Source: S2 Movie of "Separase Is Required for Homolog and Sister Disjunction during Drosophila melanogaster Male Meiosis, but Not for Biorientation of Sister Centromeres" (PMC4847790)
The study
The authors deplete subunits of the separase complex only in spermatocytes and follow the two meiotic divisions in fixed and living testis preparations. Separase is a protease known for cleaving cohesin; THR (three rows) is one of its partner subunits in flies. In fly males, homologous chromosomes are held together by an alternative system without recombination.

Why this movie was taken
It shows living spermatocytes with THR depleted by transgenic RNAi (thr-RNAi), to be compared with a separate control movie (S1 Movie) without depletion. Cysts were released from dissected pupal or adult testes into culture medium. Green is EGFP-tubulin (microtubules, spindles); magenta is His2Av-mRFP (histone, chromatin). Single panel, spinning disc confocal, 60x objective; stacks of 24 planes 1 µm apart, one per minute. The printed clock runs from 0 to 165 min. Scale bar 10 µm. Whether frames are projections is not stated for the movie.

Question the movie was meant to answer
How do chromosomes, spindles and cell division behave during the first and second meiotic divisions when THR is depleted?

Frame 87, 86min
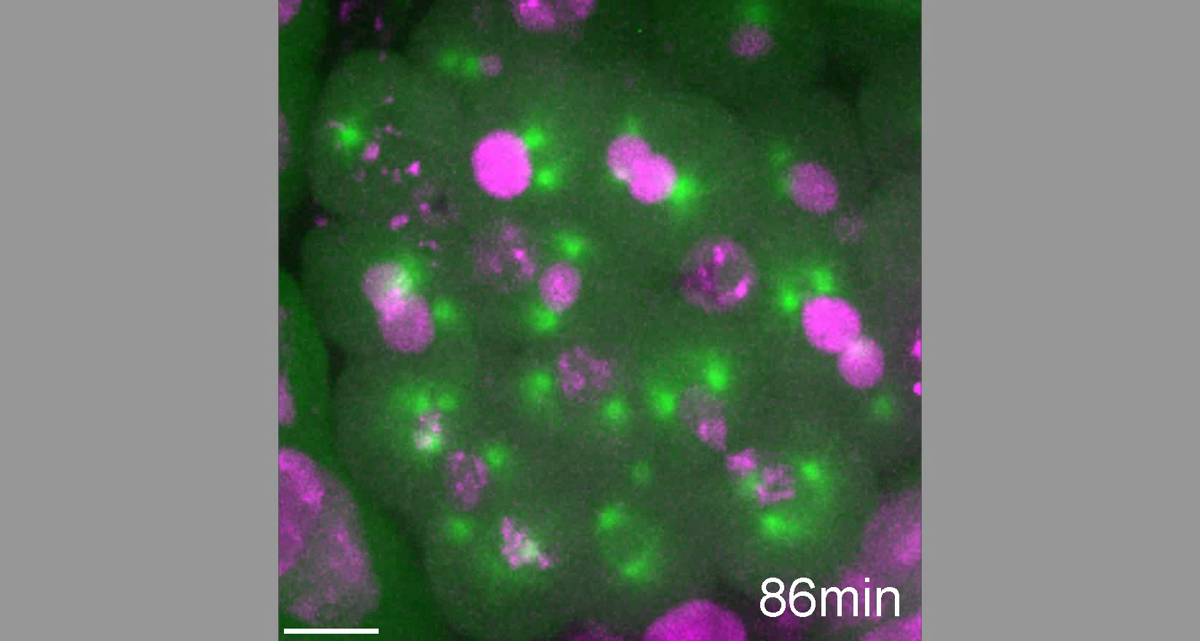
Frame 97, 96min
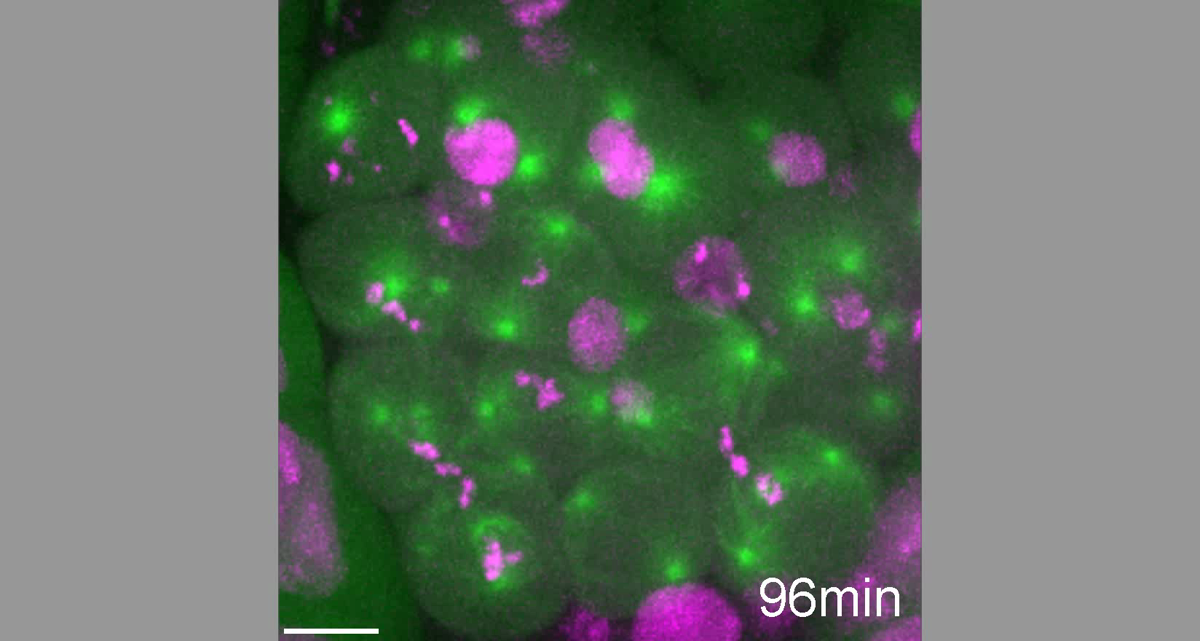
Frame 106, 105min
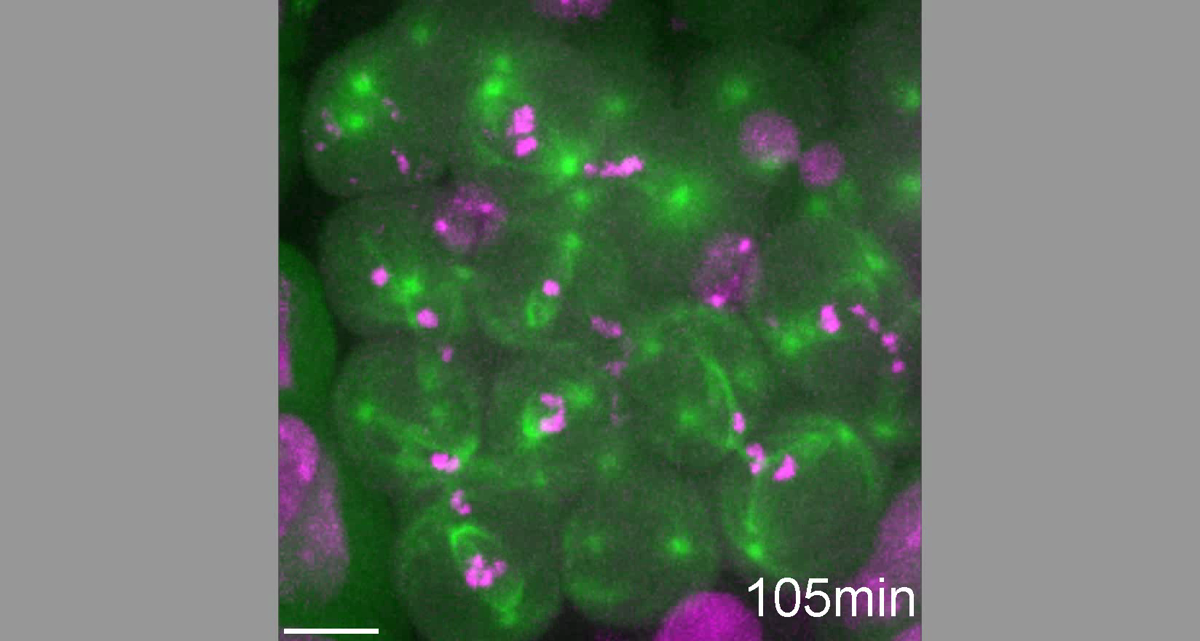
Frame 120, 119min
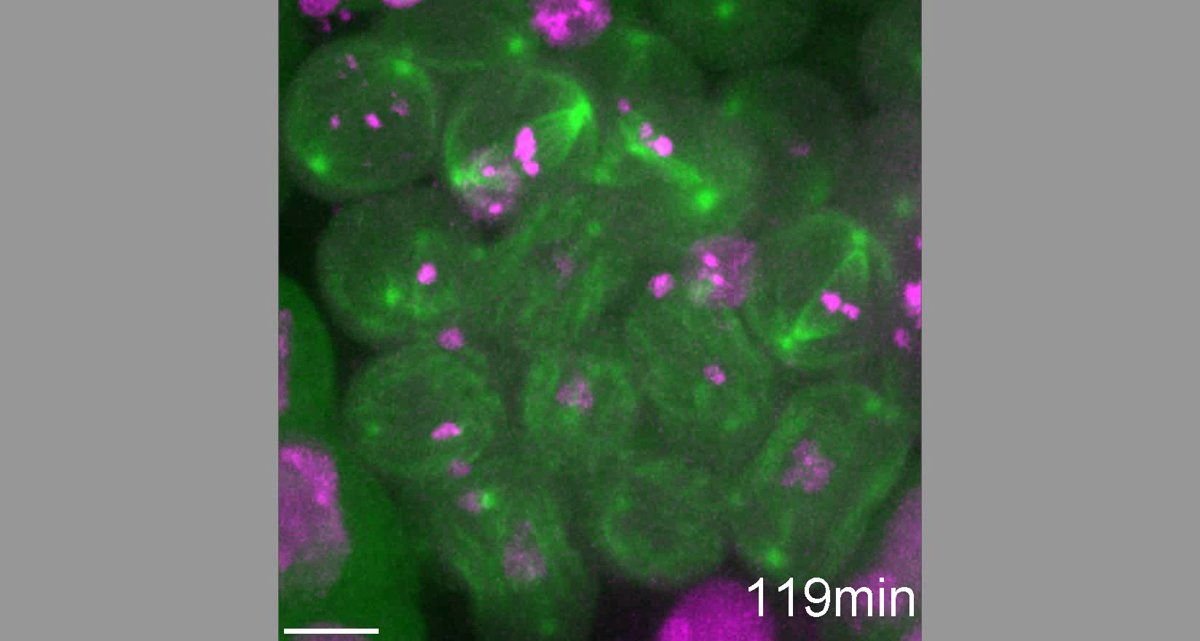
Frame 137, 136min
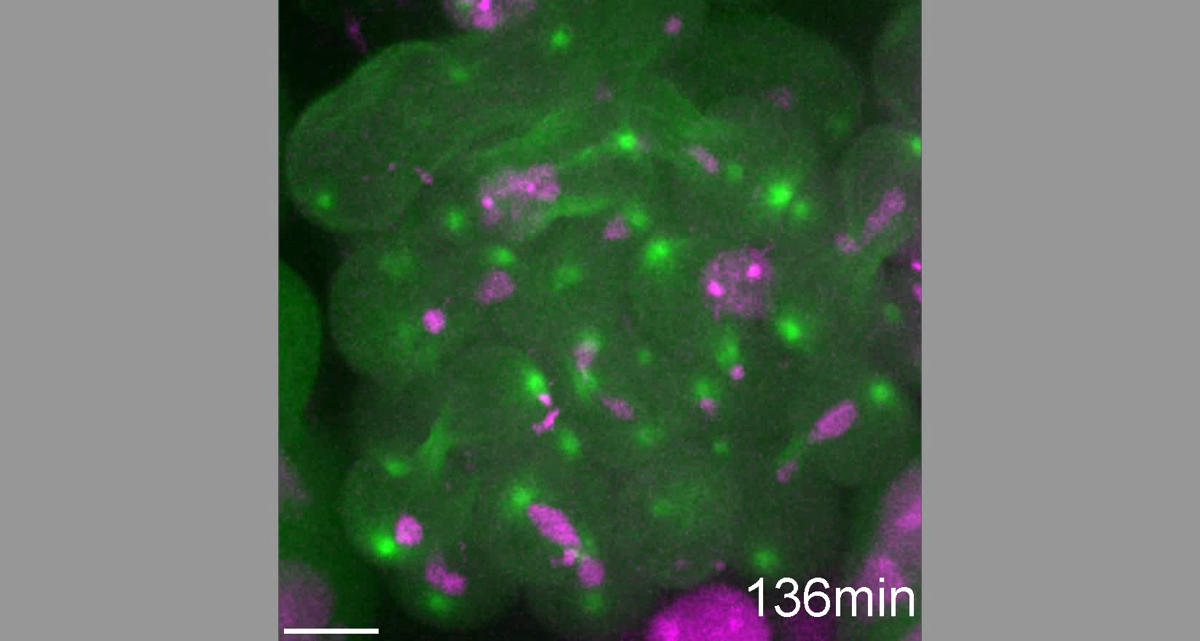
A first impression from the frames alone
Chromatin shared across an old cell boundary is re-apportioned during meiosis II, just before exit. Seen: at 103-108 min, several compact His2Av masses form a chain at the boundary. By 113 min, one mass lies inside the upper daughter and the others have joined as one cluster that moved into the lower daughter. Loosening of the chromatin follows from about 112-114 min. Inference: two spindles in already divided daughters may pull against each other on linked chromosomes, so the final chromosome share is settled partly in meiosis II and not only when the meiosis I furrow closes. The parting comes so close to exit that it could be mechanical rupture, topoisomerase action or residual separase activity. Such a transfer would create aneuploidy by a route the notes describe only as tether breakage.

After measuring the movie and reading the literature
Linked chromosomes fall back in meiosis II
In one pair of fly sperm-forming cells depleted of a separase subunit, a chromosome lump waiting at the old boundary joins the chromosomes of the cell it apparently already belonged to, so no transfer is shown, and the paper itself already describes a real transfer of this kind in another pair.

What cannot be shown comes first. The movie has no membrane, ring-canal or chromosome marker, so neither a tether nor its rupture was tested. Integrated histone signal, the test the first reader proposed, was run but does not decide the matter: it cannot say where the middle lump came from, and 50-140 bright pixels are saturated.

When separase cannot act, fly spermatocytes fail to split homologs in meiosis I and the furrow divides the joined mass unevenly. In one lower-right pair the reader saw a chain of lumps at the old boundary sorted into two daughters, and proposed that chromatin is re-shared in meiosis II.

The movements are real in this pair. The upper-to-middle distance grows from 3.6 um (frame 101) to 9.2 um (113), while the middle and lower lumps merge. The distances hold across thresholds through frame 110; at 113 the split fails at the two highest.

The change of owner is not supported. At envelope breakdown the middle lump condenses inside the lower nucleus, facing the neck. In 6 of 6 frames from 103 to 108 the tubulin peak at the neck lies between the upper and middle lumps. Signal sums point to no clear exchange: the upper lump rises about 15% by frame 107 and the lower two fall 16% by 113. 

The likeliest account is that the meiosis I furrow fixed the shares and a fine link delayed the middle lump. The link is inferred: no histone thread is visible from frame 103, so late congression without a link remains a serious rival. Parting precedes loosening by about 5-8 min, which speaks against exit as the cause. Protein-link loss, breakage and topoisomerase action cannot be told apart.

The general idea is in the source paper. Fig 4A and the S8 legend report a fine bridge retracted at meiosis II onset so that a centromere joins the other cell's set; I count about 5+3 dots becoming 6+2. Sampled frames of three movies (S1, S7, S9) show no such chain. S3 Fig shows a conjunction protein persisting in meiosis II, compatible with a link but not proof of one.

What is left is later timing in one pair. In a second pair, lower left, a lump from the lower nucleus merges with the upper one for about 12 min and then separates again, which does not amount to net transfer. A ring-canal marker with CID-EGFP would settle both.

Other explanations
1. Net transfer of M from upper to lower daughter: about 10%. For: M sits at the boundary, and the near-constant sums do not test M's origin. Against: M condenses in the lower nuclear outline.
2. No tether by frame 103, M only congressing late: about 35%. For: no His2Av on the U-M line from frame 103. Against: U-M stays 34-43 px through frame 107 with the spindle bent to the vertex, then opens quickly.
3. Residual separase or exit-linked cleavage: about 8%. Against: parting precedes loosening by about 5-8 min. The paper sees no thr gene-dose effect but does not rule out residual THR.
4. Topoisomerase, DNA breakage or loss of protein links: cannot be separated with these data.
5. Rotation or focus change: about 5% as the whole cause. It can alter projected distances but would hardly make M and L become one loosening mass.
Percentages overlap because 1 concerns ownership and 2-4 the cause of parting.

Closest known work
PMC4847790 (opened; source), the nearest: a fine bridge between homologs retracted in meiosis II after THR depletion, with one centromere changing sides. What differs in S2: parting about 20 min after envelope breakdown, and no transfer shown. What is left as new is only that later timing, in 1 pair.
PMC4718638 (opened, passages): in human cells bridges keep kinetochore attachment and rarely break in anaphase, and unequal k-fibre change may put both bridged chromosomes in one daughter or a micronucleus; same idea of re-apportioning, but within a single mitosis.
PMC8505897 (opened, passages): gaps in mitotic bridges often are real breaks and correlate with bridge-kinetochore distance; single mitosis.
PMC7529252 (opened, passages): thr-RNAi or uncleavable UNO gives bridges cut by cytokinesis; no meiosis II parting in the passages read.
PMC7347108, PMC2562520: search abstract only.

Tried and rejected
Plain thresholding merges M and L in frames 94-95, 96-100 in part, and 110 onward, so watershed was used; it fails at frame 113 at high thresholds. Pre-breakdown nuclear signal was not used for shares, because of saturation and soluble His2Av. Integrated signal was dropped as a test of M's origin. Top-right pair: masses part at about frames 111-120 and loosen at about 123 by eye, but debris and the image edge prevent measurement. Upper pair: a small mass separates at about 116-122, origin unclear. Lower-left pair: tracker swaps labels while masses are merged.

